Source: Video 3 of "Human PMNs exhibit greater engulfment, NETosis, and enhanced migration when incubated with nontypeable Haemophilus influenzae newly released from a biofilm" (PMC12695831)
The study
The authors incubate PMNs, isolated from healthy donors' blood, with three NTHI populations: grown planktonically, collected from the fluid above a biofilm, or newly released from a biofilm by a monoclonal antibody against DNABII matrix proteins. They compare PMN uptake of bacteria, NETosis (judged by visual loss of cell membrane integrity) and migration.

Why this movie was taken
Videos 1-3 cover strain 86-028NP; by file order this should be the antibody-released population (the file has no caption or label). Bacteria express GFP (green) and carry pHrodo Red, a pH-sensitive dye meant to fluoresce red in acidic places such as a phagolysosome. Grey is transmitted light and shows the PMNs, which are unstained. Bacteria settled on glass for 30 min; PMNs were then added and imaging began at once. Single panel, 100x magnification, one image every 30 s, about 10 min in total. No clock or scale bar is printed.

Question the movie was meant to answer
What do PMNs do when placed with these bacteria, in uptake, red signal, membrane integrity and number of cells in the field, and when?

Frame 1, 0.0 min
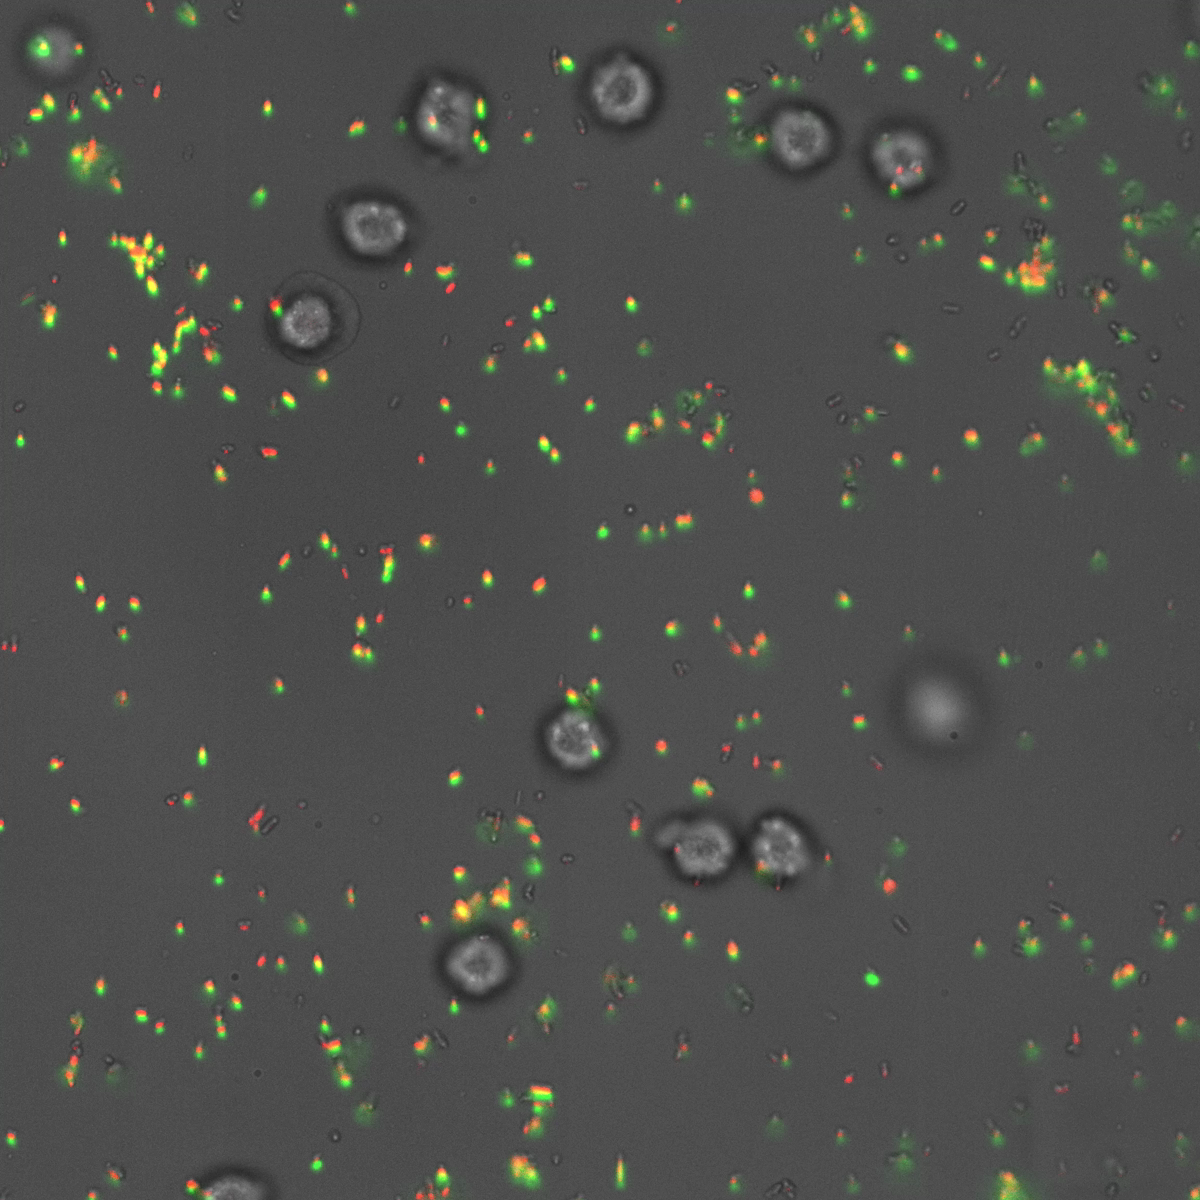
Human neutrophils have just been dropped onto nontypeable *Haemophilus influenzae* settled on glass, so this is an encounter at its start. Neutrophils normally sense bacterial products and opsonins, flatten, crawl by actin-driven protrusion, and wrap bacteria into phagosomes that fuse with granules. In other work, strong stimulation can instead lead to NETosis, in which chromatin decondenses and the membrane finally ruptures. The experiment asks which course these cells take with bacteria presumably just freed from a biofilm.

About a dozen neutrophils are in view, most still round and granular, as expected of cells that have barely adhered. Two are blurred, probably still sinking. One of a touching pair bears a small protrusion, perhaps its first pseudopod. Another has a granular centre inside a wide, thin, clear rim, which could be a swollen, damaged cell or a thinly spread margin; one frame cannot decide.

The bacteria lie singly and in small clusters, and a few touch neutrophils, but contact does not establish uptake. Many free bacteria already show pHrodo, so red alone cannot report a phagolysosome here; a rise inside a cell could suggest one, but a missing rise would not exclude uptake, because human neutrophil phagosomes can stay alkaline for about 30 min (PMC6405516). The red-green offset repeats across bacteria, so it is an imaging offset, not biology. Some rods show little of either label, so unlabelled uptake could be missed.

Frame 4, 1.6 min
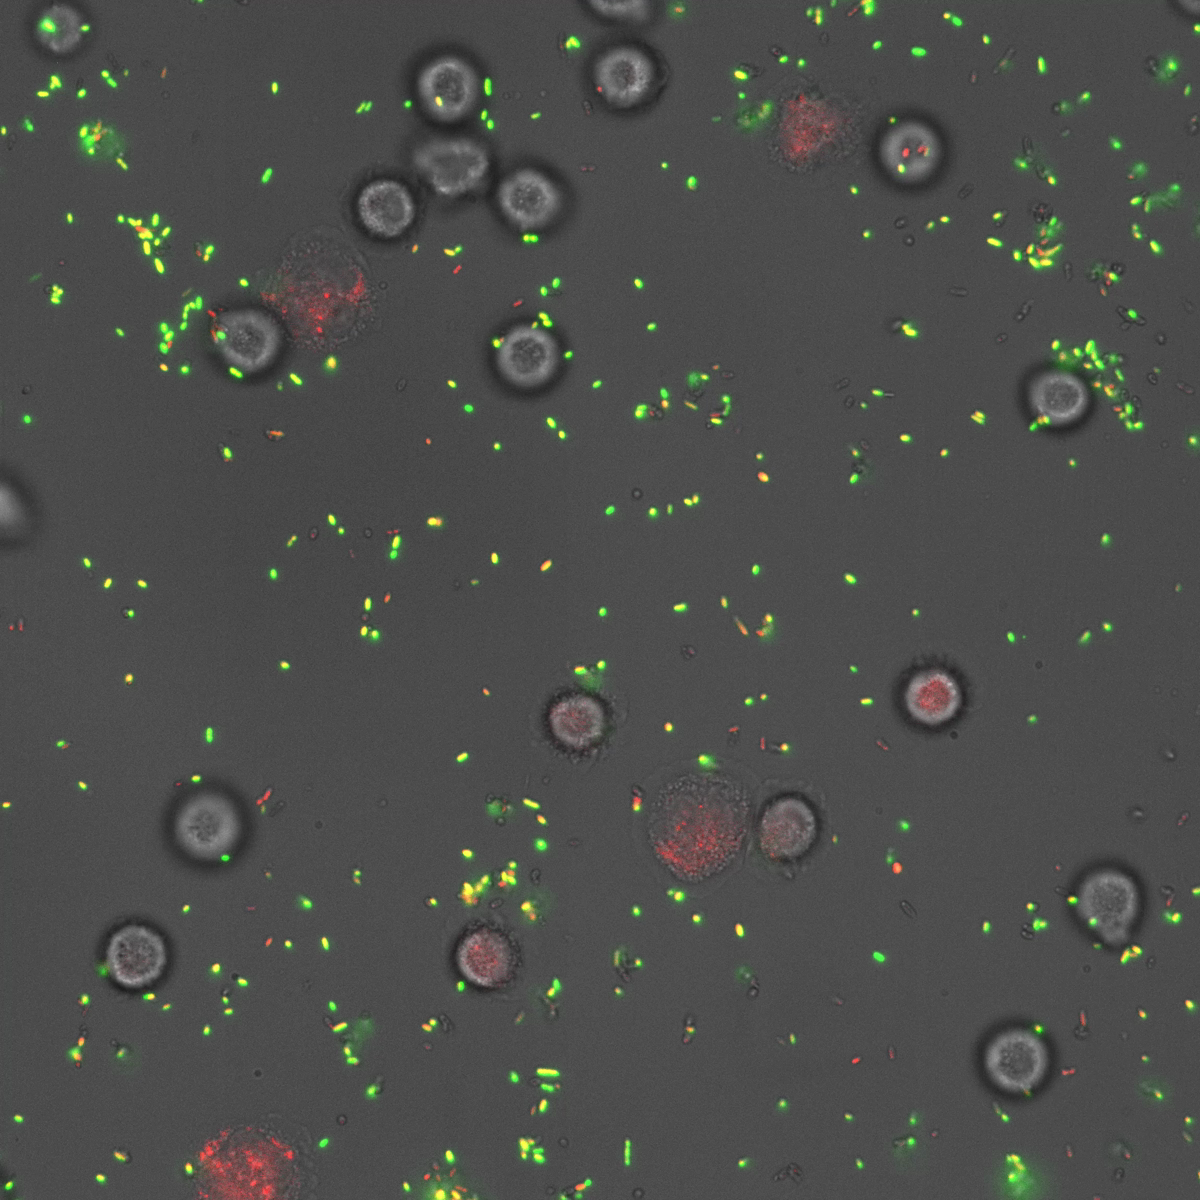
Some neutrophils are losing membrane integrity within about a minute and a half of meeting the bacteria, while others are still landing. The cell with the wide clear rim was the first to go: within 30 s it lost its refractile edge and flattened into a granular ghost, so the rim was probably early membrane swelling. Three more have now collapsed, including one of the touching pair, which turned red while still round and then swelled and lost contrast within about 30 s. Several other round cells now show the same red haze, some with a ruffled edge, and may be next.

This red is diffuse or granular with little matching GFP, unlike engulfed rods. Probably dye is reaching the cell's interior or acidic granules, perhaps through a leaking membrane. One intact cell holds discrete red spots, but they were there at 0.0 min and have hardly brightened, so rods attached to it or lying beneath it explain them as well as uptake does.

Classical NETosis usually takes hours, and in live imaging with live bacteria NETs took from 10-20 min up to an hour (PMC5423591). Rapid lysis is therefore a serious alternative; without a DNA stain, released chromatin is unproven.

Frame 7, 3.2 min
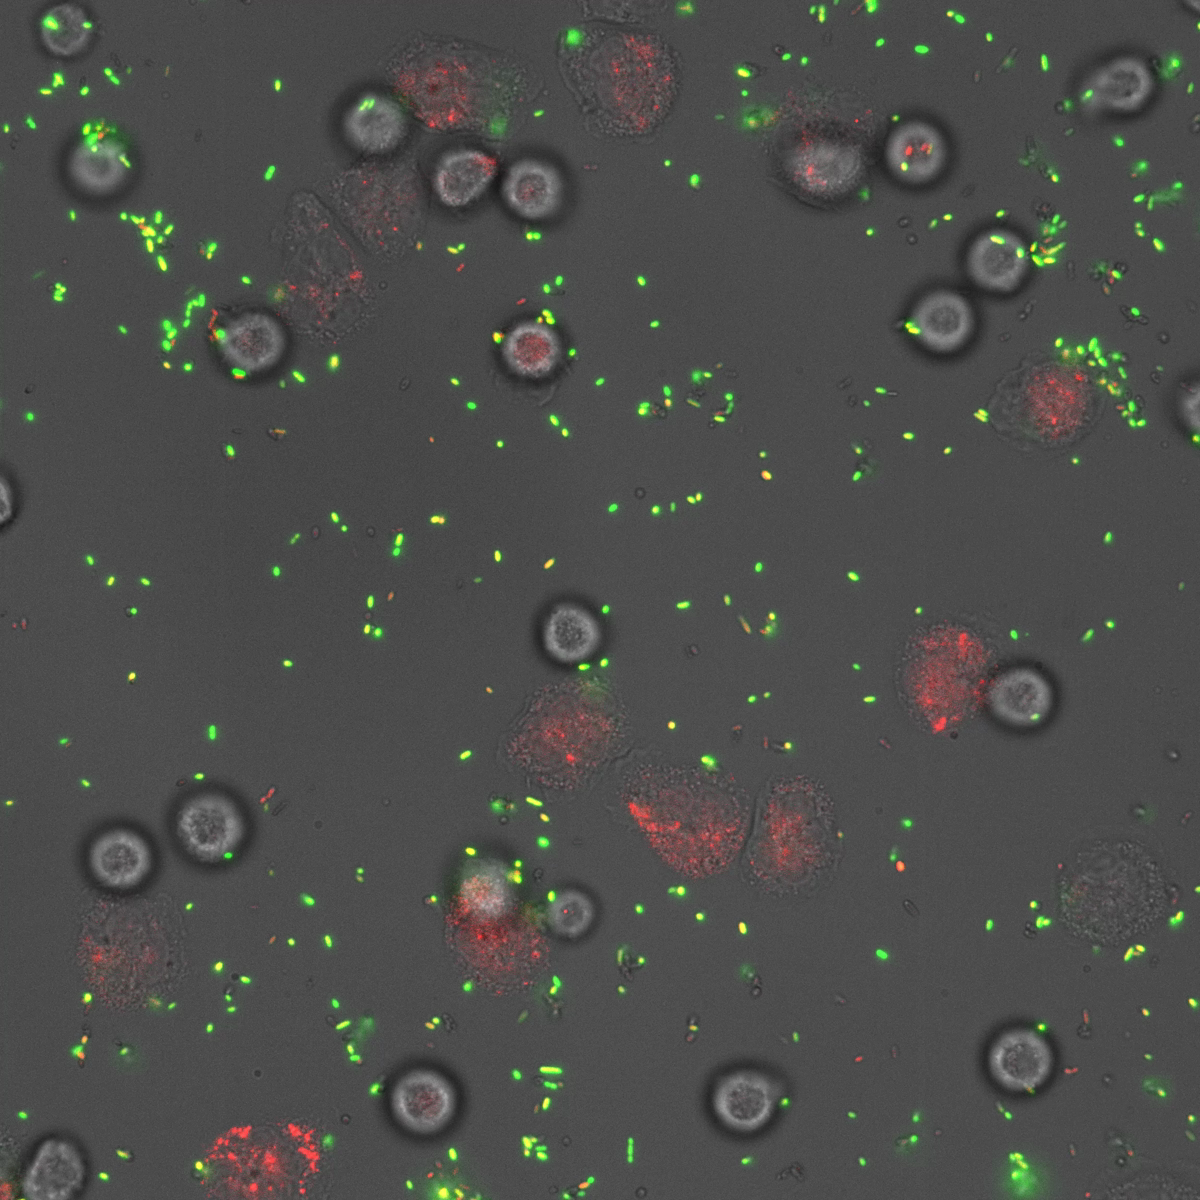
Neutrophils are losing membrane integrity faster than bacteria are visibly being engulfed. All four round cells with red haze lost their refractile edge within the next 30 s, supporting the haze as an early warning. At least six more followed, one by one, each switching from a refractile sphere to a wide granular ghost within a frame or two, as expected if the membrane abruptly fails and water enters.

Red is not required first, though: several cells collapsed from an almost unstained state. One that had landed near the right edge at 1.1 min with a blunt protrusion drew it in, showed only a trace of red at 2.6 min, and then nearly doubled in width into a ghost almost without red. The red may therefore mostly report dye reaching granules or nuclear material through a failing membrane rather than acidified bacteria. Many adjacent rods stayed in place, with no clear engulfment before collapse.

The cell with discrete red spots remains intact, so whether its rods are swallowed or attached, they have not quickly killed it. Another round cell has just reddened. Fresh cells sharpen from blur as they settle, so their growing number reflects sedimentation more than demonstrated migration.

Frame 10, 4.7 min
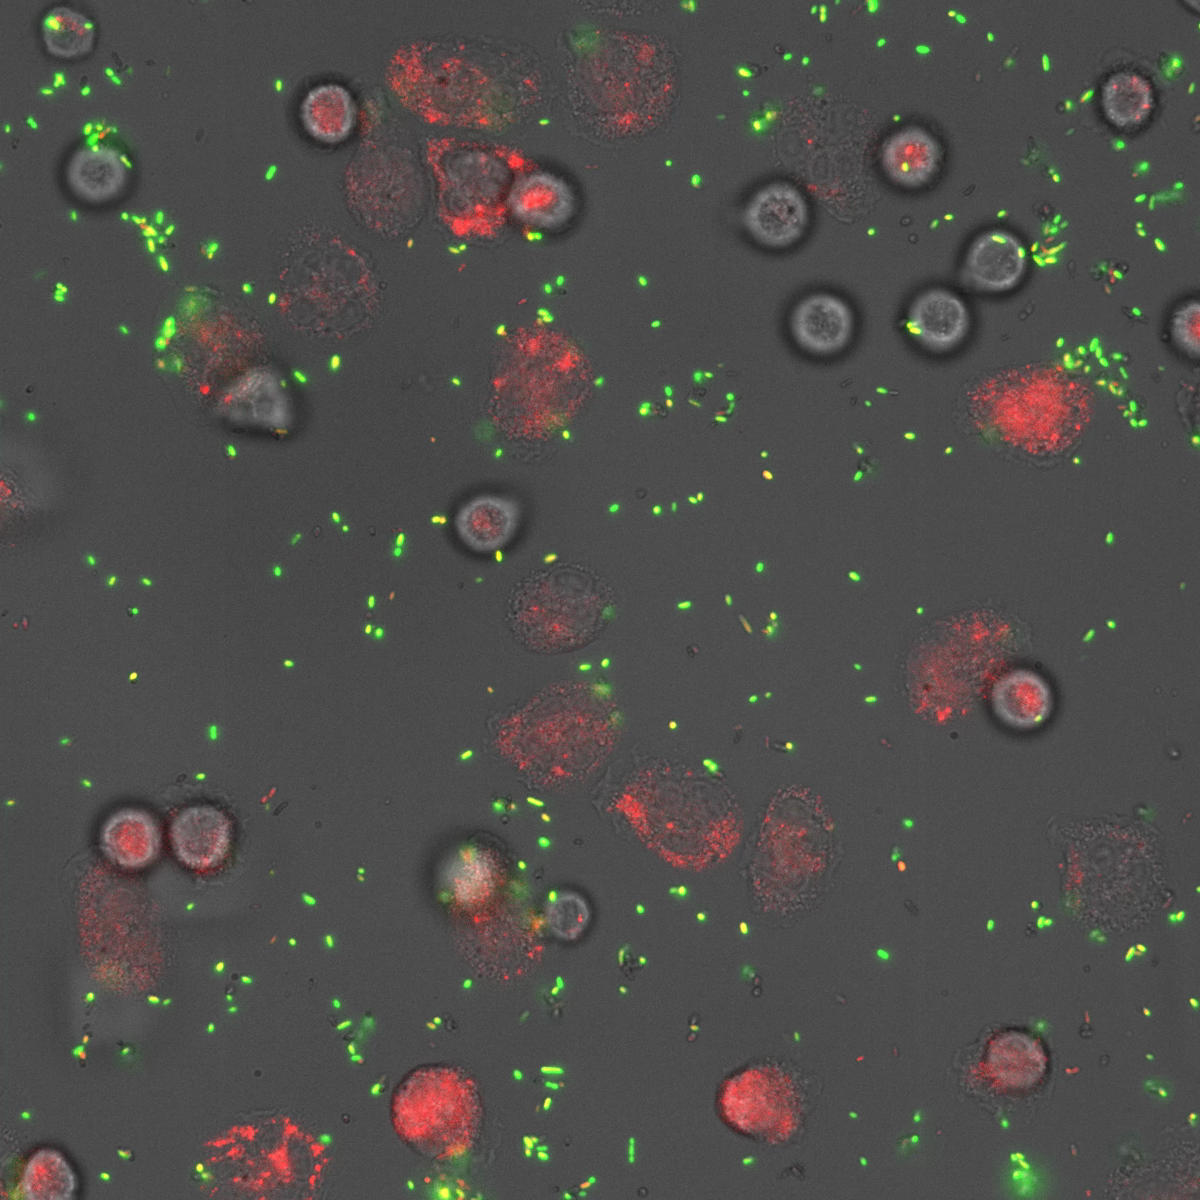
Neutrophil lysis has become a wave, and most cells that were intact at 3.2 min have now turned red or collapsed. The sequence is clearer. Haze fills a round cell, intensifies over 30-90 s, then the cell swells and flattens, as in the pre-reddened cell by the upper-middle ghosts and two bottom cells now swelling bright. Another cell shed a ruffled fringe, probably blebbing or detaching membrane, and was a weakly red ghost 30 s later; a lower-right cell now shows a similar fringe.

Several ghosts grew redder after losing integrity; in the one beside the large bacterial cluster, red roughly doubled between 3.2 and 4.7 min. This weakens phagosomal acidification as the source and suits dye collecting on exposed chromatin or granule proteins, though surviving acidic granules remain possible.

Contact alone does not set the timing: two neighbours with attached rods remain intact and unreddened. The spotted cell now has a red core, so its earlier survival may be ending. Bacteria blur at some ghost edges, perhaps lifted or trapped rather than engulfed. Fresh cells keep settling; one began to redden within 30 s.

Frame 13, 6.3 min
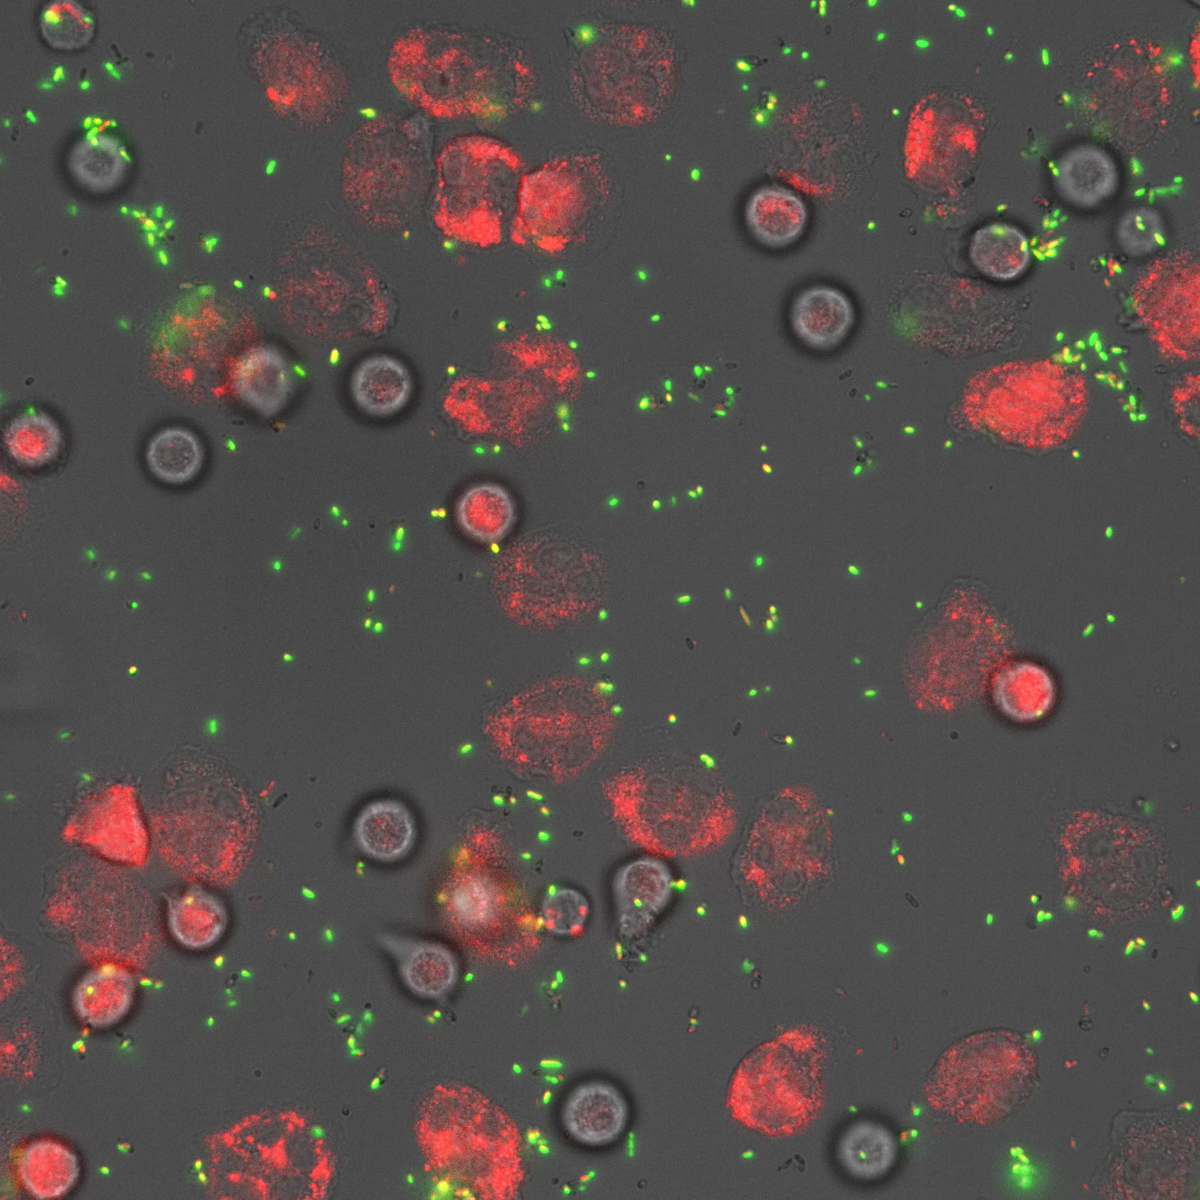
Neutrophil lysis continues through haze, intensifying red and collapse, and newcomers enter the sequence quickly. Two that settled next to the left-hand ghosts were red by 5.3 and 5.8 min; between them and those ghosts, an older red cell became angular and flattened. At least seven other cells collapsed, including both fringed ones, supporting the fringe as a sign of imminent membrane failure.

The delay varies: the cell touching the right-hand ghost first showed haze at 3.7 min and has brightened for over two and a half minutes, yet stays round. Perhaps dye enters through a partial leak before the membrane finally fails.

Of the two neighbours with attached rods, one collapsed by 5.8 min after only a ruffled rim and a trace of red; the other has begun to redden but stays intact. The spotted cell with the red core has also collapsed, its spots lost in general red. Two other cells keep discrete red spots without haze and remain intact. In the smaller one the spots have about doubled in brightness since 3.2 min, while free rods have lost red; this is the better candidate for uptake, although dye gathering in its granules or on its membrane would look similar. Two fresh arrivals have drawn-out tails, possibly polarisation or early membrane shedding, but neither has demonstrably crawled.

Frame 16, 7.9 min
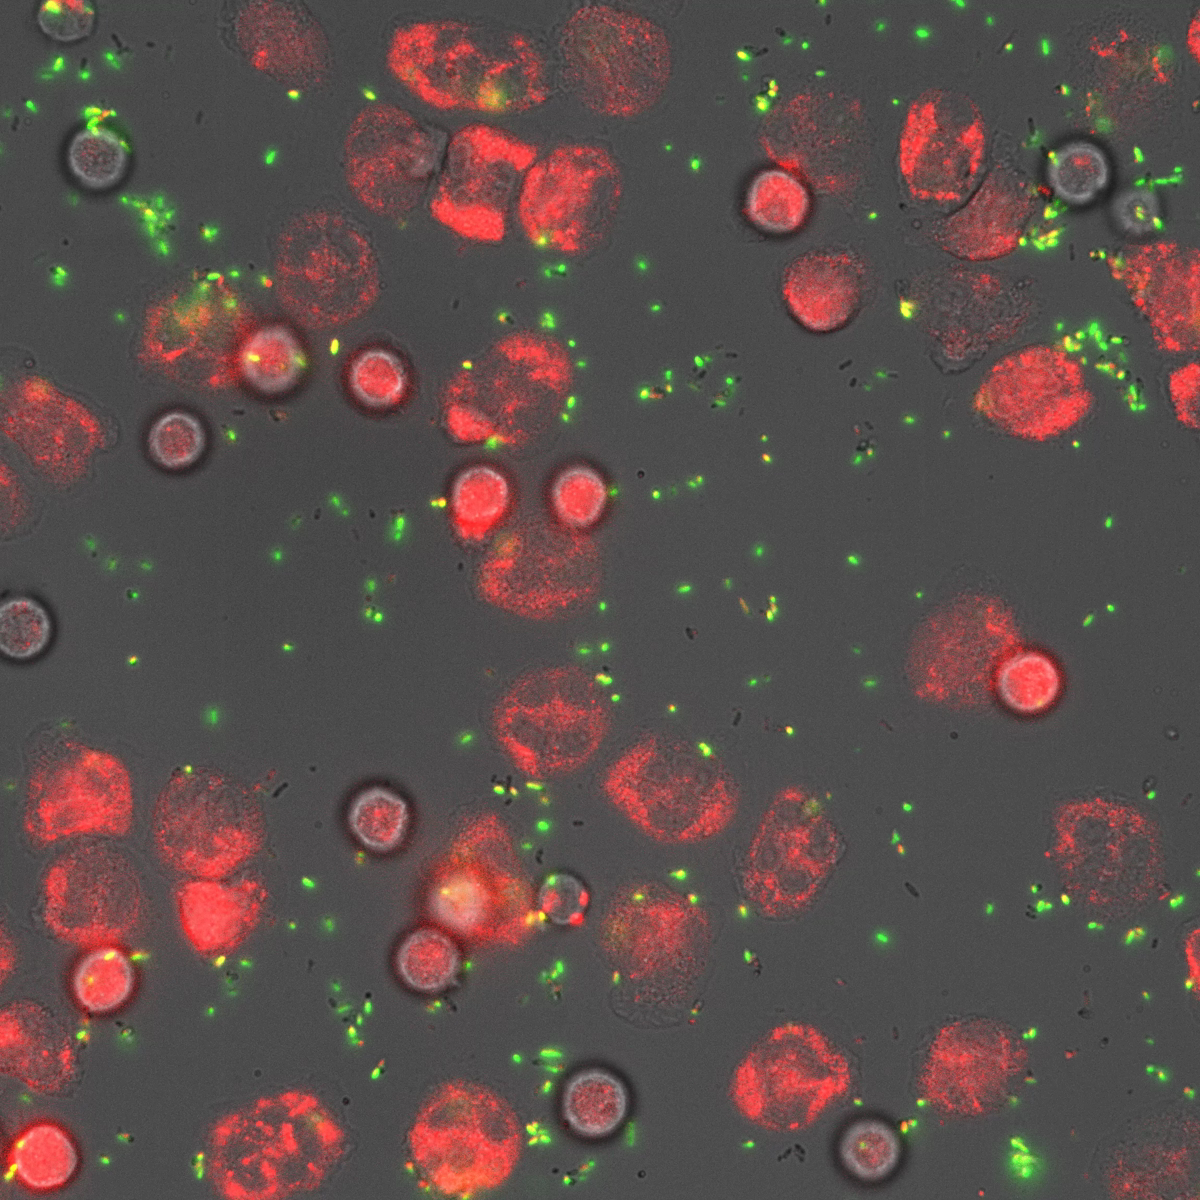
Neutrophil lysis continues, and reddening of the remaining intact cells is outpacing visible engulfment. At least five more red cells lost their round, refractile form or began flattening, including the second neighbour with attached rods, so both of that pair have now failed. One cell beside the left-hand ghosts brightened, then became angular and flattened against them within about 30 s, as another did earlier.

The tailed cells showed no crawling. One collapsed by 7.4 min; the other lost its tail, rounded up and gained haze, which favours membrane instability or a transient protrusion over migration. A newcomer first visible at 7.4 min was already red, yet the round cell on the right-hand ghost has persisted for another 90 s, so reddening and rupture are separable steps.

Many ghosts are redder and patchier, consistent with continued dye binding to nuclear or granule material, though chromatin remains unproven. The two spotted uptake candidates are still intact, and a few cells remain almost unreddened.

